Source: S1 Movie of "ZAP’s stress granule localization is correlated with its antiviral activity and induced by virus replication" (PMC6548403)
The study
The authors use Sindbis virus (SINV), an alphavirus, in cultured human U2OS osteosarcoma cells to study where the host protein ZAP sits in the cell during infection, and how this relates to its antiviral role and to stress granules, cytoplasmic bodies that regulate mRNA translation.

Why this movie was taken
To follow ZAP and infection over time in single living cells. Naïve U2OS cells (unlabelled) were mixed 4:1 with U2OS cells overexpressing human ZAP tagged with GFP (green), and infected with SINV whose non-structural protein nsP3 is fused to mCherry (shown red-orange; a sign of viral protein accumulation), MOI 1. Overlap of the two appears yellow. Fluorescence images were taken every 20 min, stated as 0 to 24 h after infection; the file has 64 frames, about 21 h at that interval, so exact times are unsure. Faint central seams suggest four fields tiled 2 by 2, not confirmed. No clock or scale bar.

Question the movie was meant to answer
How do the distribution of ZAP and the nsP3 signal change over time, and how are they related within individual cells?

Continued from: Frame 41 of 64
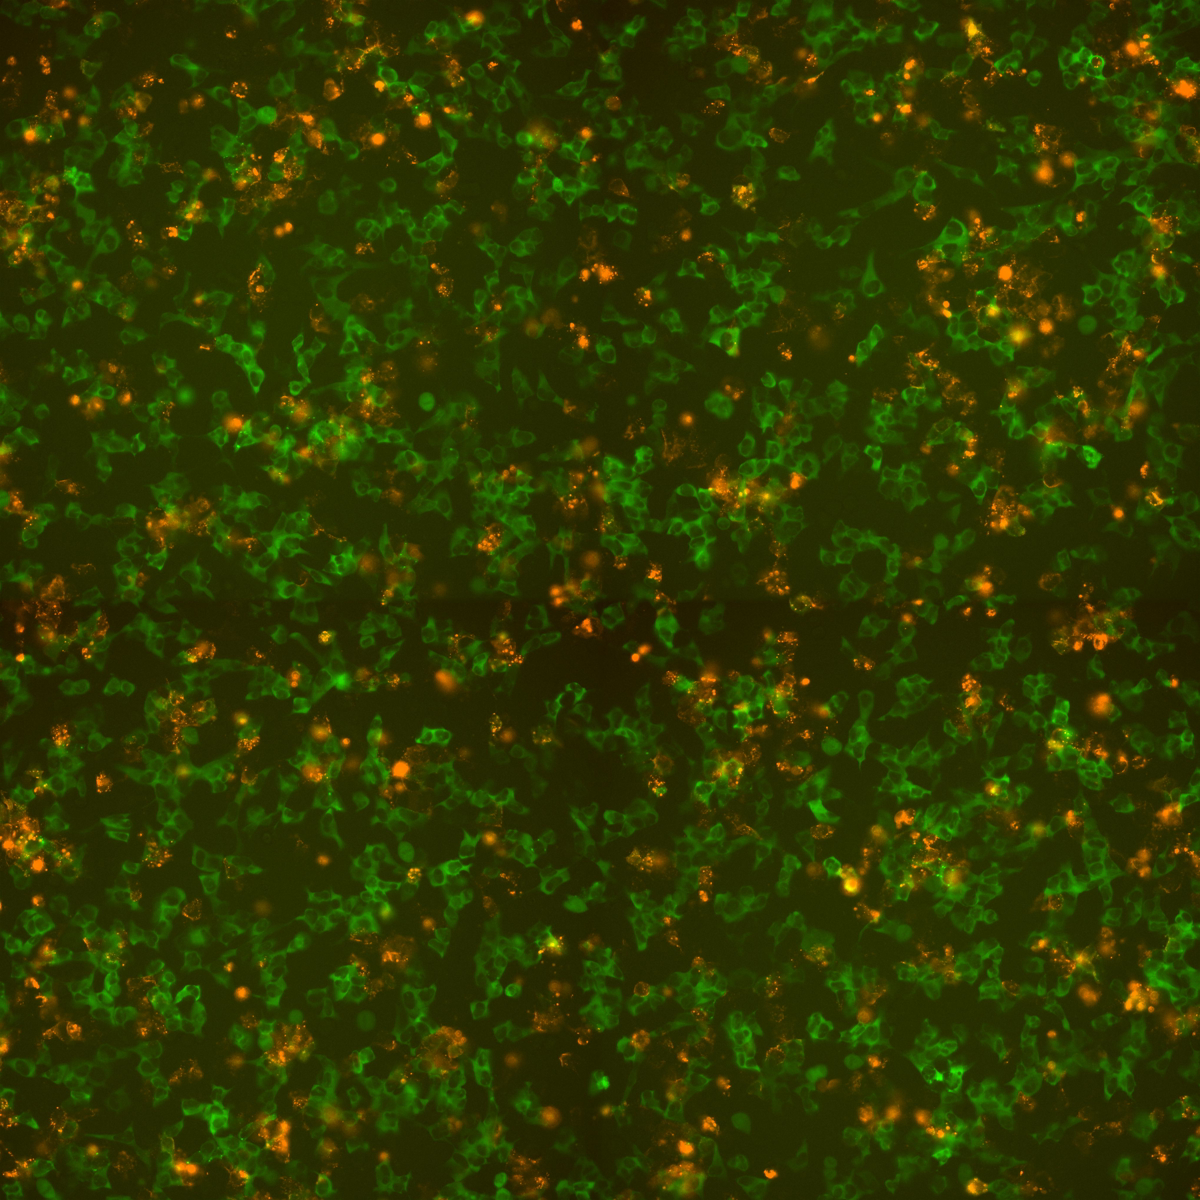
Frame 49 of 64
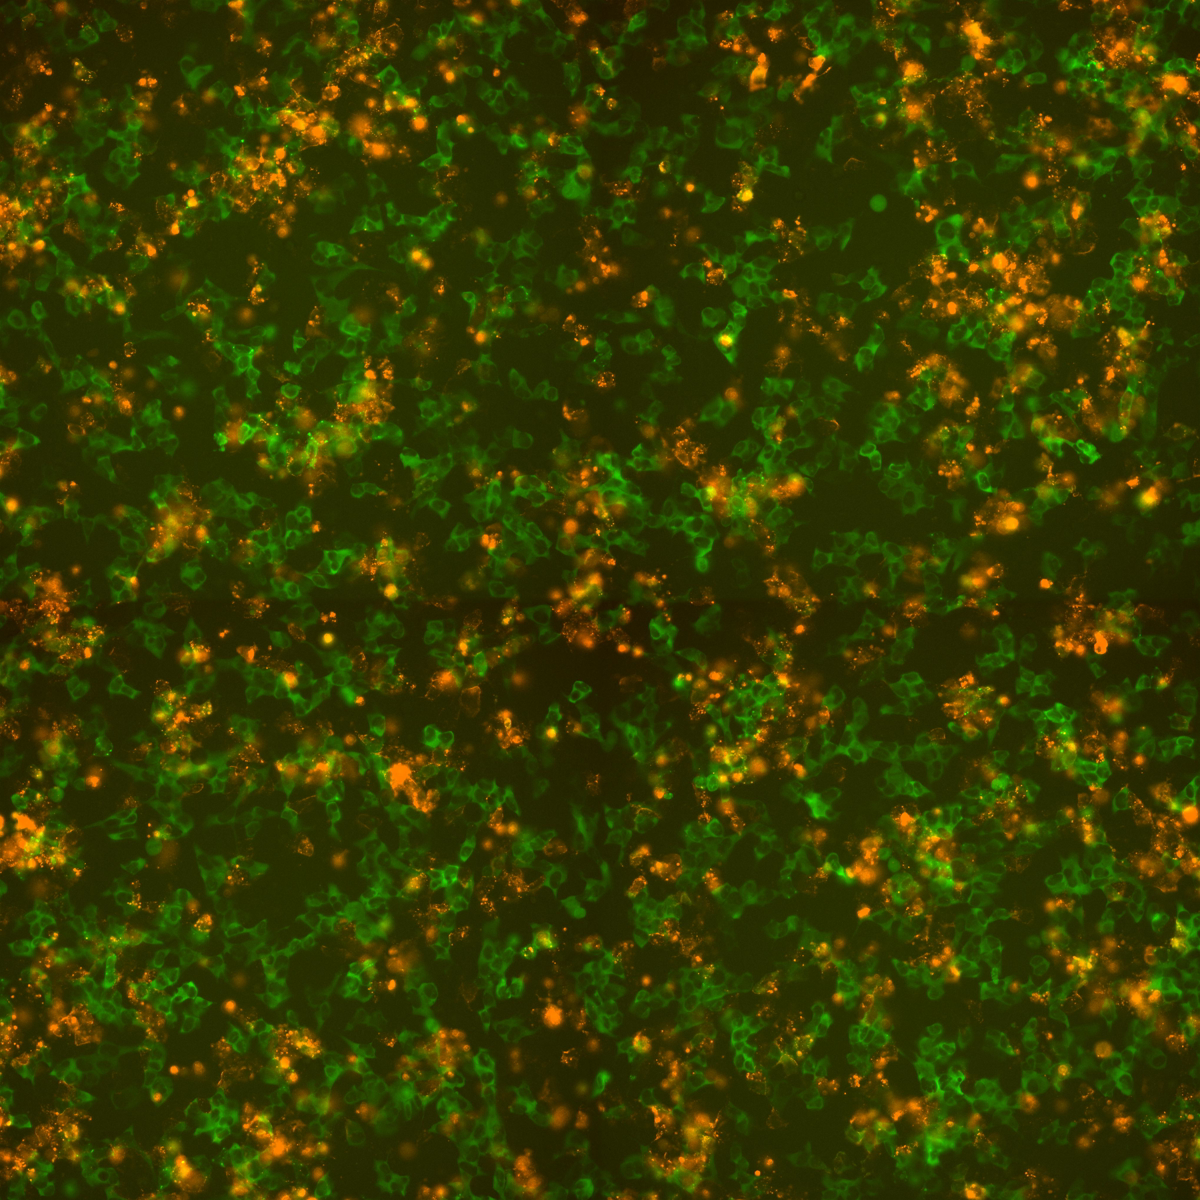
Infection is consolidating into larger foci, and more ZAP-GFP cells in or near them gather ZAP into dots. Over about 2 h 40 min, the nsP3-mCherry area doubles and fills in around earlier positives, most clearly in the dense upper-right cluster, where newly granular cells now surround older compact, bright ones. This stage gradient strengthens the case for local second-round spread, though delayed first-round infections in naïve patches could contribute.

In the left-central focus, one ZAP-GFP cell carries a string of ZAP dots around its edge by about 15 h, when nsP3 there is still very low; nsP3 signal over it rises only near the end of the interval, partly as glow from neighbours. ZAP dots here seem to come before viral protein. In the upper part of the field, another ZAP-GFP cell shows a row of dots with no nsP3 at all, although an infected cell lies just beside it. A signal too early or too weak to make visible nsP3 may be enough to gather ZAP, perhaps viral RNA itself; that is a guess. Most other ZAP-GFP cells stay diffuse.

ZAP-GFP cells also keep dividing. In the upper middle, one becomes round and evenly filled with ZAP within 20 min, elongates, and splits into two cells that spread again: mitosis, not infection. A faint nsP3 patch already lay beneath it, in an elongated shape of its own that stays put while the ZAP-GFP cell divides. That patch, probably a naïve cell, then contracts to a bright ball against the daughters, so it is an overlap rather than a double-positive cell.

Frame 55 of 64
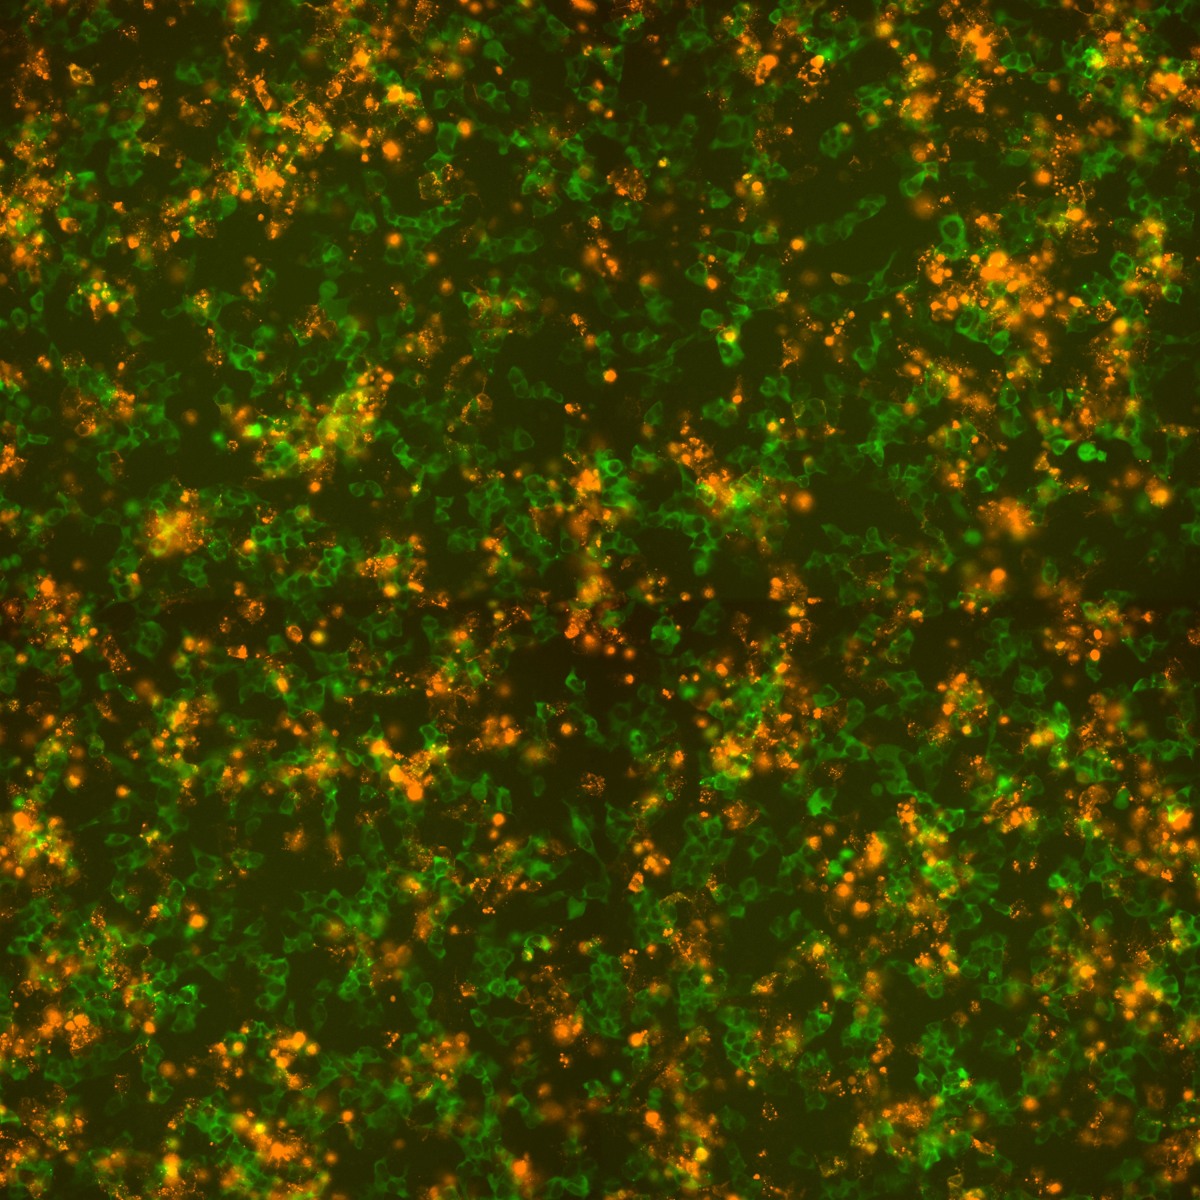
Infection keeps recruiting cells while the earliest-infected ones deteriorate. Over about 2 h, newly granular nsP3-mCherry cells fill in around older foci, including beside an older bright mass left of centre, and the large upper-right focus becomes denser with compact, bright cells. This mixture of stages continues to fit local spread followed by cytopathic rounding, with rounding itself concentrating some of the signal.

ZAP dots now have different outcomes in different cells. In the lower left, a narrow ZAP-GFP cell develops a column of dots, and nsP3 over and around it climbs about fourfold in the same two hours, so gathering ZAP did not keep viral protein away. In the upper part of the field, the cell with the row of dots loses them by the end of the interval and stays free of nsP3. Right of centre, one of two daughter cells from a recent division gains dots while its own nsP3 stays very low. ZAP relocation is therefore transient in at least one cell and not always followed by visible infection, perhaps because some cells clear or contain the virus.

In the mixed focus left of centre, two ZAP-GFP cells shrink to compact, very bright bodies that, unlike dividing cells, neither split nor respread. They are probably dying, with nsP3 on or next to them, and the brightness reflects contraction rather than ZAP induction. In the upper left, bright nsP3 bodies lie over ZAP-GFP cells whose ZAP forms no matching dots, so overlap is the better reading. In the upper middle, the infected ball stays against the two ZAP-GFP daughters, which remain spread.

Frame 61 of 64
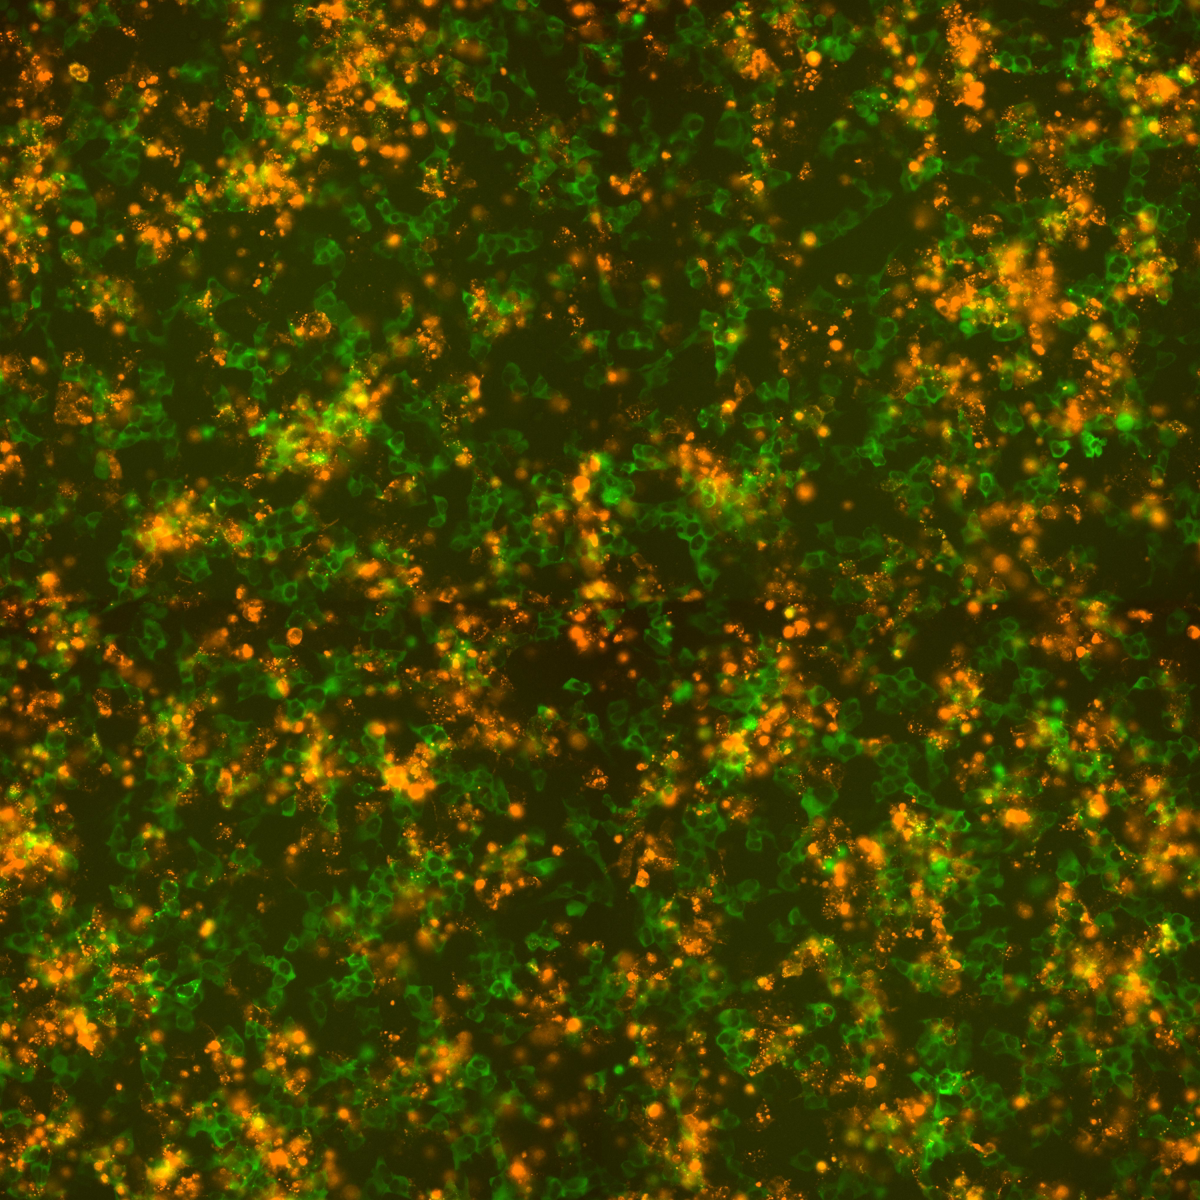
Infection is still spreading while its older foci break down. Over about 2 h, nsP3-mCherry fills in around existing foci and now covers more than a fifth of the field, and in the upper-left band more granular cells turn into compact, bright bodies. The large upper-right focus becomes a blurred heap, probably as dying cells round up and lift off the substrate.

Many ZAP-GFP cells beside these foci remain attached and healthy enough to divide. At the edge of the upper-right focus, a large ZAP-GFP ring fills in as ZAP enters the nuclear space, splits into two lobes 20 min later, and the daughters reappear as spread rings by the next frame. Division this close to heavily infected neighbours suggests that this cell was not yet shut down by the virus.

ZAP is still relocating in new cells. Left of centre, a ZAP-GFP cell that had been smooth gains a few sharp dots from about 18 h 40 min, when nsP3 over it is barely detectable; weak granules appear around it afterwards. The daughter cell right of centre keeps its dots with almost no nsP3 in it. Such cells support ZAP gathering before viral protein builds up, or in its absence. In crowded foci nsP3 now covers a larger share of ZAP-GFP area than of the rest of the field, so either restriction is leaking there or dying infected cells are piling onto ZAP-GFP cells; this view cannot separate the two.

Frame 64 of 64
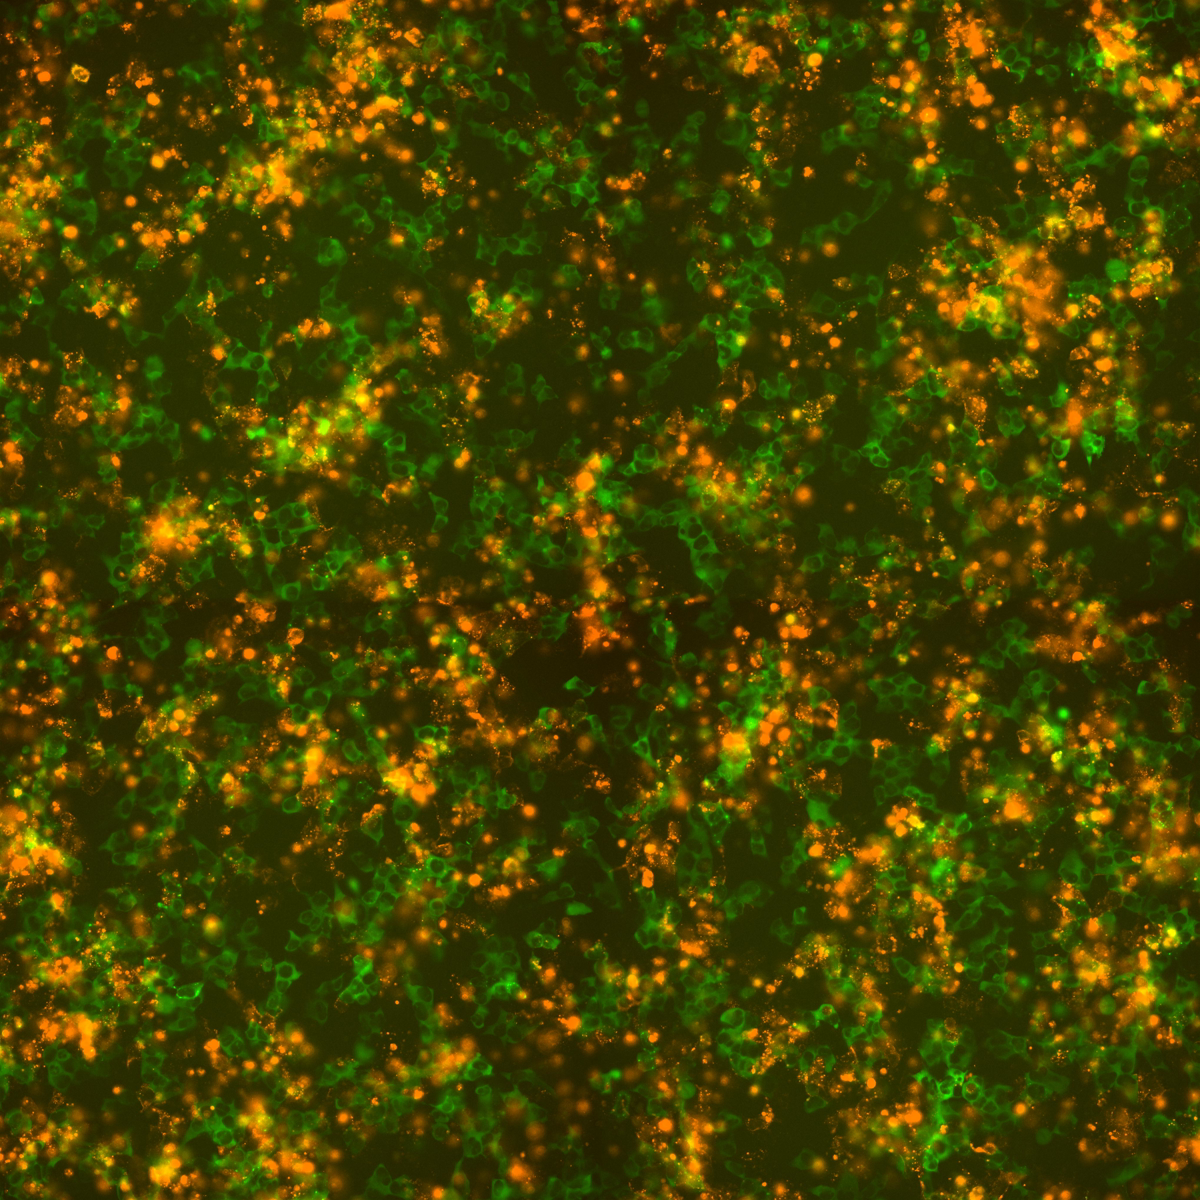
Over the final hour, infection is still recruiting cells, though more slowly, while older foci stay full of compact, probably dying ones. Right of centre, several spread cells gain brighter granular nsP3-mCherry within 20 to 40 min, so the culture has not fully reached a plateau.

Most ZAP-GFP cells remain attached with diffuse cytoplasmic ZAP after hours beside heavily infected neighbours, and close to three-quarters of the ZAP-GFP area is still free of clear nsP3. Even the arc around the gap, however, now has granular nsP3 scattered over and between its cells. Across the field nsP3 covers a somewhat larger share of ZAP-GFP area than of the rest, the reverse of the early pattern. The late frames alone therefore do not demonstrate restriction: infected bodies heaped on ZAP-GFP cells, empty gaps and unmarked naïve cells all distort the comparison.

Left of centre, the dotted ZAP-GFP cell keeps its ZAP dots, with only weak nsP3 granules nearby. Toward the lower right, a bright, blurred ZAP-GFP patch gives way to a compact, ZAP-filled round body with little nsP3, probably dividing or detaching, and a separate body strong in both signals, probably an infected or dying ZAP-GFP cell. Resolving whether the dots are stress granules needs higher magnification and a marker such as G3BP.

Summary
Sindbis virus turns its RNA into replication proteins, including nsP3, while ZAP can bind that RNA and, in other work, block its translation and promote its decay (PMC5245905). Early on, ZAP-GFP cells spread, moved and divided, with ZAP diffuse in the cytoplasm and largely excluded from nuclei. The area they cover grew until about 11 to 13 h, then levelled off. Grainy nsP3-mCherry first became visible at about 5 h (frame 17), then appeared in well over a hundred patches by 8 h. By about 10 h 40 min, several infected cells had become compact, probably through cytopathic effect. From about 13 h (frame 41), positives clustered, and by 16 to 18 h granular cells filled in around older compact ones, suggesting local spread of progeny virus. Over the same period some ZAP-GFP cells in or near infected foci gathered ZAP into cytoplasmic dots, in several cases while nsP3 was still low or absent. At about 21 h (frame 64), infection was still expanding, more slowly, and many infected cells were rounded or out of focus. Times are approximate.

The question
The movie answers this partly. nsP3 is absent in frame 1, faint and granular in frame 17, widespread in frame 41, and in dense foci with compact cells in frames 55 and 64. ZAP-GFP is diffuse and cytoplasmic in most cells throughout, but in a minority it relocates into sharp dots, tentatively from frame 27 and clearly from about frame 40. In single cells the dots can appear while nsP3 is very low (left-central focus, about frame 45; left of centre, frame 57), can be accompanied by rising nsP3 (lower left, frames 49 to 55), or can come and go without nsP3 (upper field, about frames 44 to 53). ZAP dots and nsP3 granules match only in part: from frame 41, about four in ten nsP3 granules over ZAP-bright areas sit on locally raised ZAP, against about two in ten at nearby positions. Early, nsP3 covers a smaller share of ZAP-GFP area than of the rest of the field (about two-thirds at frame 25), as restriction predicts; the difference is gone by about frame 45 and slightly reversed at the end. Stacked cells, empty gaps and unmarked naïve cells prevent a fair test, and several apparent double-positives are infected neighbours lying on ZAP-GFP cells. Whether the dots are stress granules is unresolved.

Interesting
ZAP dots can come before visible nsP3, and at least one cell lost them and stayed nsP3-negative. Incoming or low-level replicating viral RNA may trigger the dots, and ZAP may then sometimes win (moderate confidence in the sequence, few cells; low in the cause). Confocal time-lapse with G3BP and a viral RNA probe, in infected and mock cultures, would test it.

Infection foci develop a stage gradient, with granular nsP3 cells around older compact ones. Progeny virus probably infects nearby cells, though slow first-round infections could contribute (moderate confidence). Neutralizing antibody added after entry, or a single-cycle virus, should abolish focus growth.

ZAP-GFP cells keep dividing beside infected foci, while a few collapse into compact bright bodies that neither split nor respread. The first suggests cells not yet shut down by virus, the second death where restriction failed (high confidence in the divisions, low in the cause of death). Tracking cells with nuclear and death markers, relating early ZAP-GFP level to later nsP3, and varying MOI or TRIM25 would explain who survives.

